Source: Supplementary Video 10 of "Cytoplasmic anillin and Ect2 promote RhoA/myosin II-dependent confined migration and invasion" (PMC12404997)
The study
The authors follow human cancer cells moving through narrow spaces, in microchannels, gels and living animals, and ask what anillin and Ect2, two proteins best known from cell division, do there.

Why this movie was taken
It belongs to the mouse part of the study. HT-1080 fibrosarcoma cells expressing GFP-anillin and NLS-mCherry were implanted in the deep dermis of nude mice and imaged through a dorsal skin-fold window by multiphoton microscopy. The cells shown are confined and near the tumour edge. Top: GFP-anillin, purple heat-map. Bottom: the same field, NLS-mCherry, rainbow colours. Colour bars give intensity. NLS-mCherry is a nuclear marker; its leakage into the cytoplasm is used to detect nuclear envelope rupture. Purple arrowheads were added by the authors. Images are maximum projections of stacks with 5 µm steps, 20 min apart; the clock (hours:minutes) runs from 00:00 to 04:20. Scale bar 20 µm.

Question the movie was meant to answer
Where is anillin in confined tumour cells in living tissue, does this change over time, and how does it relate to the state of the nuclear envelope?

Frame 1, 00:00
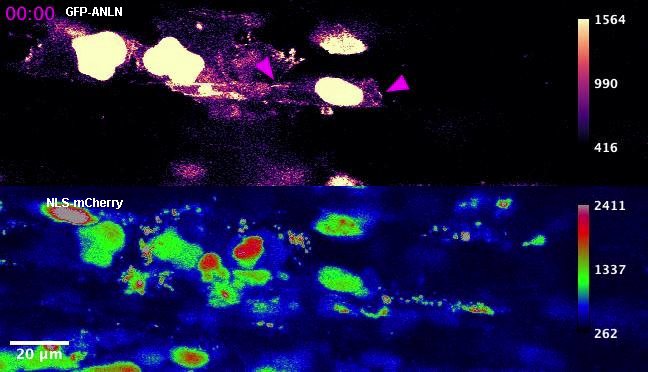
These fibrosarcoma cells are squeezed between the fibres and neighbouring cells of mouse dermis at the tumour edge, where moving forward depends on actomyosin contractility and means forcing the nucleus, the stiffest organelle, through tight gaps. Anillin is a scaffold that binds actin, myosin II, septins and RhoA, and in dividing cells it builds the cleavage furrow. In interphase most of it is imported into the nucleus [PMC5230765], as is Ect2, the RhoA activator, which keeps both largely away from the cortex. The experiment asks whether a confined, non-dividing cell nevertheless places some anillin at its cortex, and whether nuclear envelope rupture releases more.

At the start, anillin is mainly nuclear: the nuclei exceed the display range, which leaves the much weaker cytoplasmic pool visible. The marked cell is elongated, with a smooth oval nucleus close to one end. Faint anillin lines its sides and is slightly enriched at two marked places, the tip beyond the nucleus and a short stretch of flank about 20 µm away on the nucleus's other side, so a small cortical pool probably already exists. Whether the second mark is this cell's other pole cannot be told, because neighbours overlap it. NLS-mCherry fills the same nucleus with little signal in the surrounding cytoplasm, so its envelope appears intact. Which end leads cannot be told yet. The irregular clumps seen in both channels are probably autofluorescent material or debris, not anillin structures.

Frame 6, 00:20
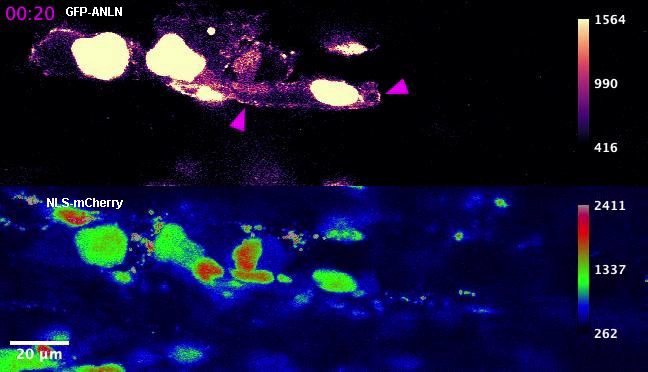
Anillin stays at the cortex of the marked cell while the nuclear envelope appears intact. This supports an interphase cortical pool that does not need rupture to supply it. Anillin now outlines much of the cell: a thin line follows one flank from the far marked region toward the nucleus, and a faint rim caps the end close to the nucleus. NLS-mCherry remains confined to the smooth oval nucleus, with no rise in the surrounding cytoplasm. The leftmost neighbour also shows an anillin rim along its outer edge, so the marked cell is not unique.

This pool probably binds actomyosin beneath the membrane, where it could support local contractility. The sharper outline need not mean new recruitment, because nearby nuclei and debris also changed as though the imaged depth had shifted. The nucleus and the end beside it barely moved, so direction remains unclear. The far mark now lies on the opposite flank, so either side of this stretch of the cell can carry anillin.

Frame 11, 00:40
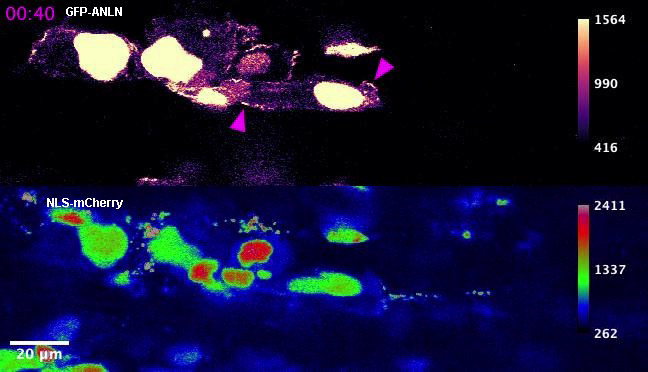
Cortical anillin in the marked cell is being rearranged rather than supplied by an obvious burst from the nucleus. At the end beside the nucleus, its brightest part has moved from the tip to one corner, while the far mark keeps a short, now more distinct segment. Anillin is probably following local changes in actomyosin or membrane shape, although 5 µm optical steps could also change which parts of a thin cortex are seen. The rounder neighbour also has clearer cortical patches despite its weakly labelled nucleus, so strong cortical signal need not accompany high nuclear anillin.

NLS-mCherry gains a bright extension behind the marked nucleus, but nuclear anillin keeps its compact oval outline. An overlapping, anillin-poor nucleus is therefore more likely than rupture, which should spread mCherry diffusely through the cytoplasm; a nuclear bulge excluding anillin is possible but less likely. The nucleus moves only about 1 µm toward the nearby end, which itself barely advances, so sustained migration is not yet shown.

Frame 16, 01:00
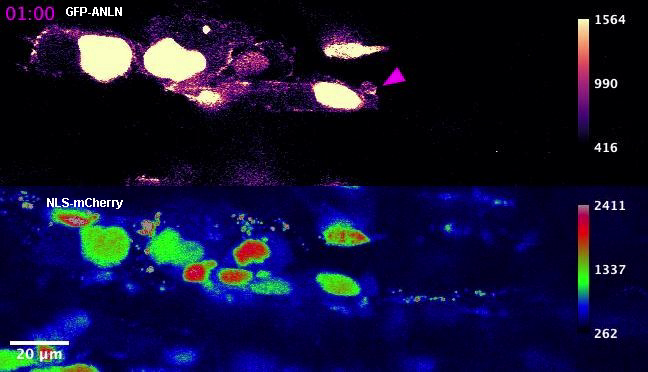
The marked cell now keeps its most distinct cortical anillin at one end, next to the nucleus, while its envelope still looks intact. There anillin outlines a small rounded lobe about 5 µm across, with a bright patch on its outer side. This could be a bleb or short protrusion whose cortex is being rebuilt or contracting, but a single time point cannot separate these. The segment at the far mark has faded, and anillin now lines the opposite flank more continuously. In the rounder neighbour, cortical anillin fades on the side facing the marked nucleus but brightens on the opposite side, so turnover or reshaping of the cortex is at least as likely as a change in sampled depth.

NLS-mCherry again fills only a compact oval in the marked nucleus, without a cytoplasmic rise. The extension behind it is gone, and a separate, dimmer mCherry body with little anillin lies several micrometres away, favouring the overlapping-nucleus reading over rupture or a bulge. Neither the nucleus nor the nearby tip has advanced, so anillin is reorganizing without net migration.

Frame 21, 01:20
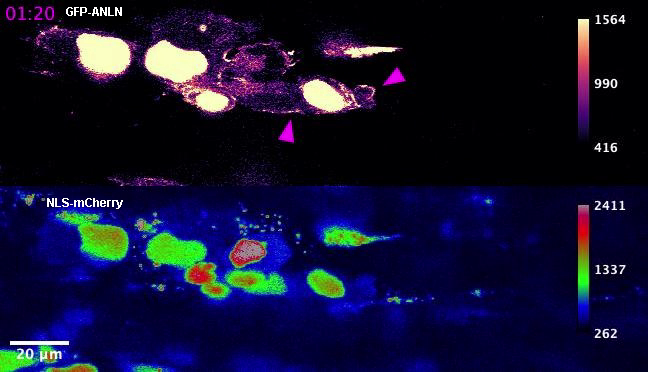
The marked cell's cortical anillin now concentrates around and behind the terminal lobe, while its nucleus backs away from that end. Anillin outlines a rounder lobe about 6 µm across and forms bright strands between it and the nucleus, possibly a contractile neck or folded membrane. The newly marked flank also carries a sharper anillin line. The nucleus has tilted and retreated 4–5 µm while the tip stays within about 1 µm of its place. Contraction near the lobe could push it back, but pulling from the other end or release of tension could do the same. Drift of the whole tissue could not, because the large nuclei farther along the row stay within 1 µm. NLS-mCherry shows no new cytoplasmic rise, so rupture is still not needed to explain this enrichment.

In the separate cell beyond it, a tapered point carrying both markers lengthens by about 4 µm. Its nucleus is probably being drawn into a narrow gap, although leakage into a thin process cannot be excluded. The rounder neighbour regains its anillin rim while its nuclear anillin stays low, so its cortical pool also fluctuates.

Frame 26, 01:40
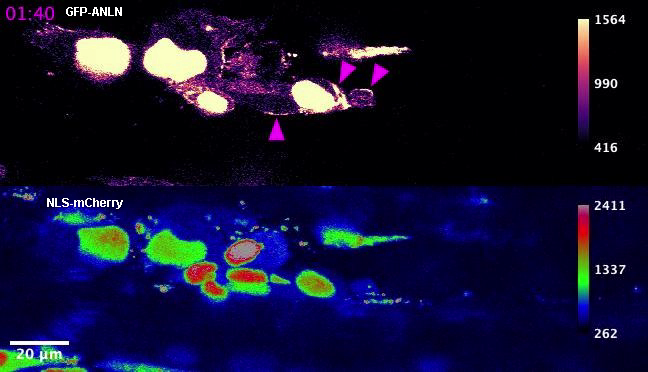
The marked cell gathers its cortical anillin into a dense band just behind the retreating nucleus, and a rear-contraction explanation gains support. The earlier strands have merged into a thicker, brighter structure running down to the base of the terminal lobe, while the nucleus moves another 3–4 µm away from it and the lobe's tip stays put. Two successive steps in one direction suggest that the lobe end is the rear: actomyosin scaffolded by anillin probably squeezes there and pushes the nucleus forward. Folded membrane, or pulling from the other end, could still produce this pattern. The lobe keeps its anillin rim, and the short flank segment now lies about 5 µm farther along the nucleus's path.

NLS-mCherry remains confined to the marked nucleus, so rupture is not needed to supply the band. The small pointed mCherry body lying ahead of the nucleus, on the side it is moving toward, lacks matching bright anillin and probably belongs to the overlapping nucleus.

In the separate tapered cell, both markers extend another 3–4 µm and the process thickens, favouring continued nuclear squeezing, though leakage remains possible.

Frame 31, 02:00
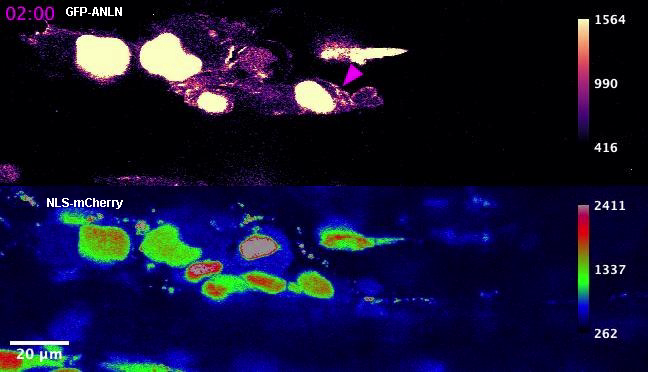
The marked cell's anillin band loosens as its nucleus stops backing away, as if a contractile episode were ending. The dense structure behind the nucleus breaks into thinner, patchy strands, and the flank segment fades to a trace. Weakening as the nucleus stalls fits a transient actomyosin band that had been pushing, but the strands may also have moved partly out of the sampled planes. The terminal lobe extends about 2 µm outward instead of retracting, so my earlier call that this end is the rear was too firm; bleb-like expansion is possible.

NLS-mCherry shows no cytoplasmic rise around the marked nucleus, so anillin leaves the band without any sign of rupture. The small mCherry body now touches this nucleus but still lacks bright anillin, so it probably remains a neighbour's.

In the rounder neighbour, the anillin-poor nucleus shifts about 5 µm away from a bright cortical strand, a similar arrangement. The tapered cell's tip stops advancing while both markers brighten in its body, so its nuclear squeezing has probably paused.

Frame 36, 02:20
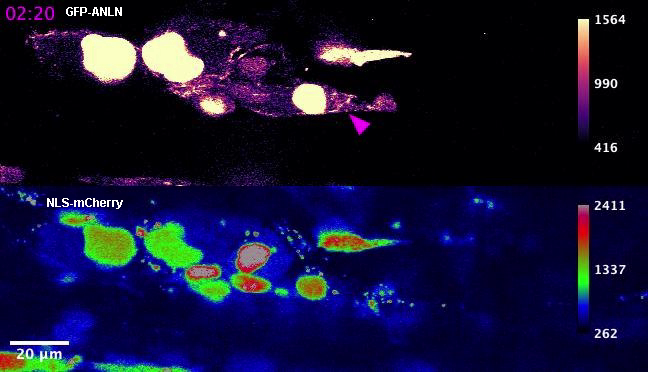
The marked cell is stretching: its terminal lobe extends about 4–5 µm outward while the nearby side of its nucleus draws back about 3 µm. This second outward step makes a retracting rear less likely, and the lobe now resembles a protrusion, or a tethered end being drawn out. The cell body narrows between nucleus and lobe, with anillin in patchy strands at this taper and in a sharper line along the newly marked flank. Actomyosin probably tightens or stabilizes this neck, though passive stretching could also align the cortex.

The nucleus rounds up rather than travelling: it shortens from about 15 to 12 µm, and its far edge moves by less than 1 µm. That suggests less squeezing, or rotation out of view. NLS-mCherry stays inside it with no diffuse rise toward the lobe, so this cortical shift again needs no rupture. The small mCherry body now sits apart from both nuclei; it may be a micronucleus rather than the neighbour's nuclear tip, as I suggested.

In the smaller nucleus further along the row, both markers dim together without clear cytoplasmic gain, favouring a depth change over leakage.

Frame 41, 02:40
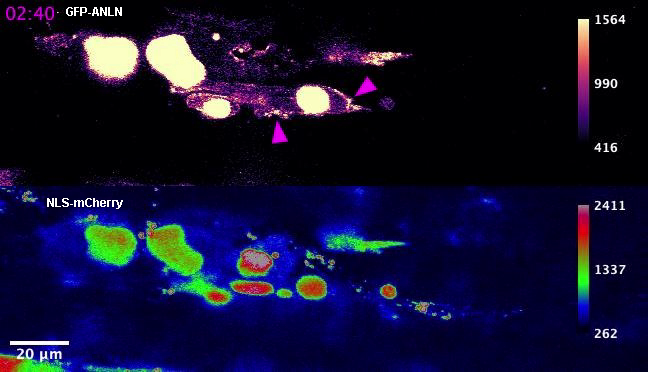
The marked cell now carries cortical anillin in two separated places. One arc runs from beside the nucleus along the flank to the tapering end, and a new cluster of bright patches lines the opposite flank, about 12 µm away on the other side of the nucleus. Anillin is probably binding locally assembled actomyosin at both sites, although sampled depth could favour one stretch of cortex over another. The nucleus barely moves, so this redistribution has not yet driven it forward. NLS-mCherry stays inside it, again without a cytoplasmic rise.

The former terminal lobe now appears as a faint anillin-containing body separated from the taper, coinciding with a compact mCherry spot about 5–6 µm wide. It may be a shed fragment, but more likely part of another cell, which would undercut my protrusion reading.

The rounder neighbour's nucleus loses more than half of its already weak visible anillin while its NLS-mCherry stays very bright and the faint haze around it does not rise. Degradation or export of anillin would fit better than rupture; a depth change affecting both markers fits poorly. Its cortical arcs persist.

Farther back, a smaller cell gains a clear anillin rim, and diffuse mCherry lies beside its nucleus. An overlapping nucleus leaving focus is likelier than leakage, because its nuclear mCherry rises.

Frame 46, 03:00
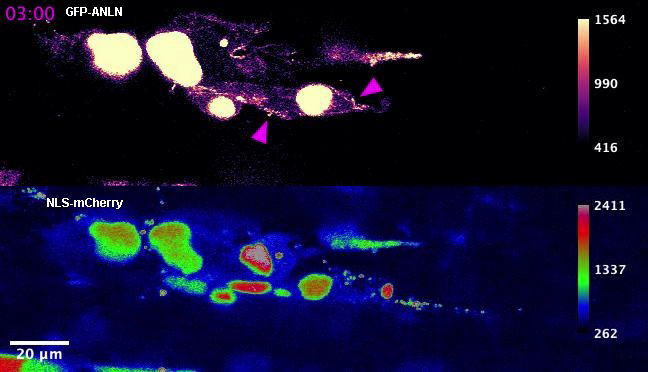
The marked cell holds its two-site anillin arrangement for a second time point, but both sites loosen. The arc beside the nucleus thins to a faint line. Across the cell, the compact cluster spreads into a broken streak along the flank, its marked part about 4 µm farther from the nucleus. Persistence favours real cortical sites over a chance of sampled depth; the loosening probably reflects actomyosin turnover. The nucleus stays in place, more angular, with slightly dimmer NLS-mCherry but no clear cytoplasmic gain, so leakage is not established. The taper now nearly reaches the small body, which has a faint anillin rim, so a link to this cell is plausible again.

The smaller cell behind loses its rim, and the diffuse mCherry beside its nucleus separates into a dim patch, supporting an overlapping nucleus rather than rupture.

In the tapered cell, both markers advance another 3–4 µm into a thinner process, so squeezing has probably resumed. The leftmost nucleus develops a blunt lobe filled by both markers, suggesting deformation without obvious leakage.

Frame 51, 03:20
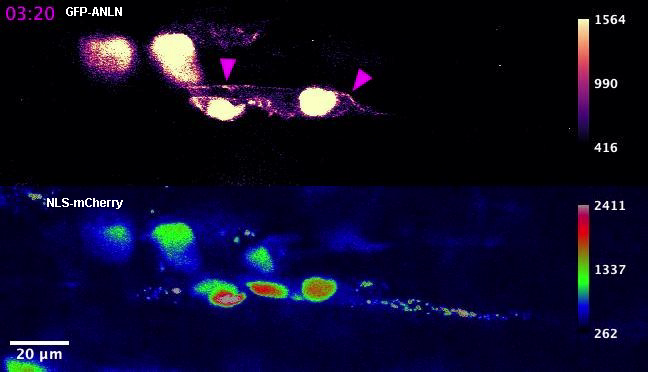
The marked cell's distinct anillin now follows long stretches of cortex rather than compact clusters. Beside the nucleus, the broken arc becomes a continuous line running from its shoulder into the drawn-out taper. A second thin line, with one bright patch, extends about 35 µm along the upper flank, while the previously marked streak opposite weakens. Anillin probably lines cortical actomyosin under lengthwise tension, although the far flank could belong to an overlapping cell. The nucleus stays round, moves only about 1 µm, and keeps its NLS-mCherry without a cytoplasmic rise, so rupture is again not needed.

Both markers fade in the tapered cell and dim in the leftmost nuclei and the rounder neighbour without cytoplasmic gain, so loss of depth is likelier than leakage. The imaged layer has therefore probably changed, which could also let the marked cell's thin lines stand out.

The body beyond the taper disappears with its mCherry spot while the taper persists. That fits a separate body, but the same depth change could have removed it from view. The anillin-poor nucleus slides about 5 µm toward the marked nucleus, and the small mCherry body moves with it, favouring a micronucleus or nuclear lobe of that neighbour.

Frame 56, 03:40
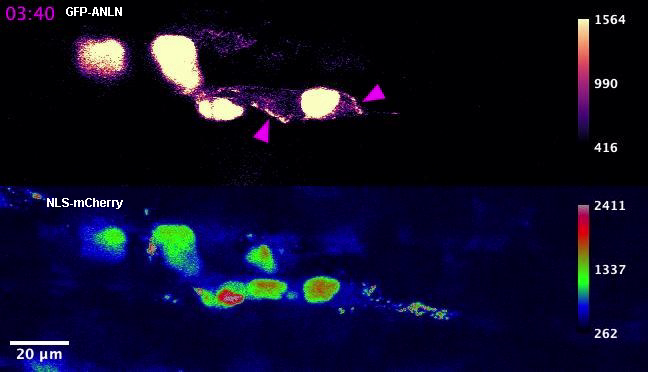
The cortical anillin again gathers into two short, opposed sites, as at 02:40. Beyond the marked nucleus, the long line into the taper shortens to a bright patch capping the cell end, with only a faint thread continuing past it. That fits the body withdrawing from a thin tether, though the nucleus moves no more than about 1 µm. On the nucleus's other side, away from this end, broken patches join into a sharp streak about 13 µm long on the lower flank, while the upper line dims. This probably reflects local actomyosin assembly rather than uniform cortical tension.

The streak runs along the edge of the anillin-poor nucleus, so my placing of this flank in the marked cell is uncertain; it may be the neighbour's cortex. That nucleus thickens and its NLS-mCherry dims slightly without a surrounding rise, suggesting rotation or relaxation. The marked nucleus also keeps its NLS-mCherry, so rupture again need not explain the redistribution.

The two leftmost nuclei partly regain both markers, supporting a depth change at 03:20 rather than leakage.

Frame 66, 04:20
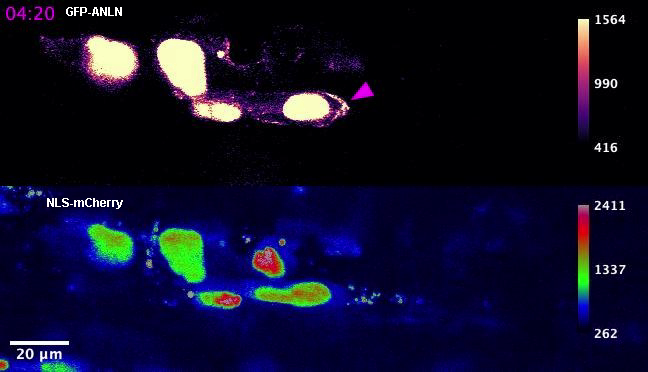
The marked cell pulls in its anillin-capped end while its nucleus moves away from that end, renewing support for this being the rear. Over two successive 20-minute steps, the tip and nucleus each move about 5 µm in the same direction. The thin tether vanishes first, then the anillin patch becomes a looped crescent between nucleus and tip, probably contractile actomyosin or folded cortex at a withdrawing end. Force from the other end could also contribute, but whole-tissue drift cannot explain it, since neighbouring nuclei shift 1–2 µm the opposite way. No advance of the cell's other end is visible, so shortening is better shown than migration. The opposite flank's streak still holds at 04:00, then thins to a faint line, so cortical anillin becomes one-sided.

The nucleus lengthens from about 13 to 16 µm and meets the anillin-poor nucleus. NLS-mCherry shows a dumbbell, but bright anillin fills only the marked cell's compact part, favouring two overlapping nuclei over one squeezed nucleus. Its nuclear mCherry holds steady with no clear cytoplasmic gain, so the enrichment again needs no visible rupture.

The rounder neighbour regains a cortical anillin arc although its nucleus, again bright with NLS-mCherry, shows almost no anillin.

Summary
In these non-dividing tumour cells, most anillin is kept in the nucleus, while a small pool sits at the cortex, where it probably scaffolds contractile actomyosin. The marked cell has faint cortical anillin from 00:00. At 01:00 anillin outlines a small terminal lobe, and by 01:40 it forms a dense band between lobe and nucleus while the nucleus backs away. The band breaks into patches at 02:00 as the nucleus stalls. From 02:40 to 04:00 anillin mostly occupies sites on both sides of the nucleus, though the opposite flank may partly belong to a neighbour. By 04:20 the lobe end has pulled in, with a crescent of anillin between nucleus and tip. Nucleus and tip end about 11 µm from where they started, moving the same way, so this end is probably the rear. The large neighbouring nuclei shift a few micrometres the opposite way, which rules out simple tissue drift. But the end extended in between, and no advance of the other end is visible, so the cell may be shortening rather than migrating. NLS-mCherry stays nuclear in the marked cell throughout.

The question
The movie answers this partly. Anillin is mainly nuclear, with a cortical pool that shifts between flanks and ends within 20 minutes and finally concentrates at the withdrawing end. Cytoplasmic NLS-mCherry beside the marked nucleus stays at about 10–25% of the nuclear level and ends no higher than it began, whereas in the authors' companion movie of a rupturing cell this ratio roughly doubles. Visible rupture is therefore not needed for cortical anillin. The movie cannot show whether rupture adds more, because no rupture is convincing. Brief, repaired ruptures could fall between frames. The nuclear anillin exceeds the display range, hiding any small loss, and coarse optical steps confuse redistribution with depth, most clearly at 03:20. No perturbation shows that anillin drives movement.

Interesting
1. The rounder neighbour has an mCherry-rich nucleus but weak nuclear anillin, which drops sharply between 02:20 and 02:40 and is almost gone at 04:20, although its NLS-mCherry is again bright and cortical arcs remain. The loss is fairly clear; the cause is uncertain. Degradation is possible, since anillin is a target of the ubiquitin ligase APC/C-Cdh1, active from mitotic exit into G1 [PMC2635356], but export could also empty the nucleus. Rupture is less likely, because the faint mCherry haze around this nucleus does not rise. A cell-cycle reporter and staining for endogenous anillin would test it.

2. The tapered cell extends a point carrying both markers by roughly 15–20 µm between 00:00 and 03:00, then largely disappears from view. Its nucleus may be threading into a narrow gap, though leakage into a thin process is possible. I favour squeezing moderately; a lamin marker plus a cGAS rupture reporter would separate these.

3. The marked cell's anillin band gathers and loosens over about 40 minutes, roughly with nuclear retreat and stalling. This could be one contractile pulse pushing the nucleus. Confidence is low, from one episode; faster, finer imaging with a myosin reporter, then laser ablation of the band, would test it.

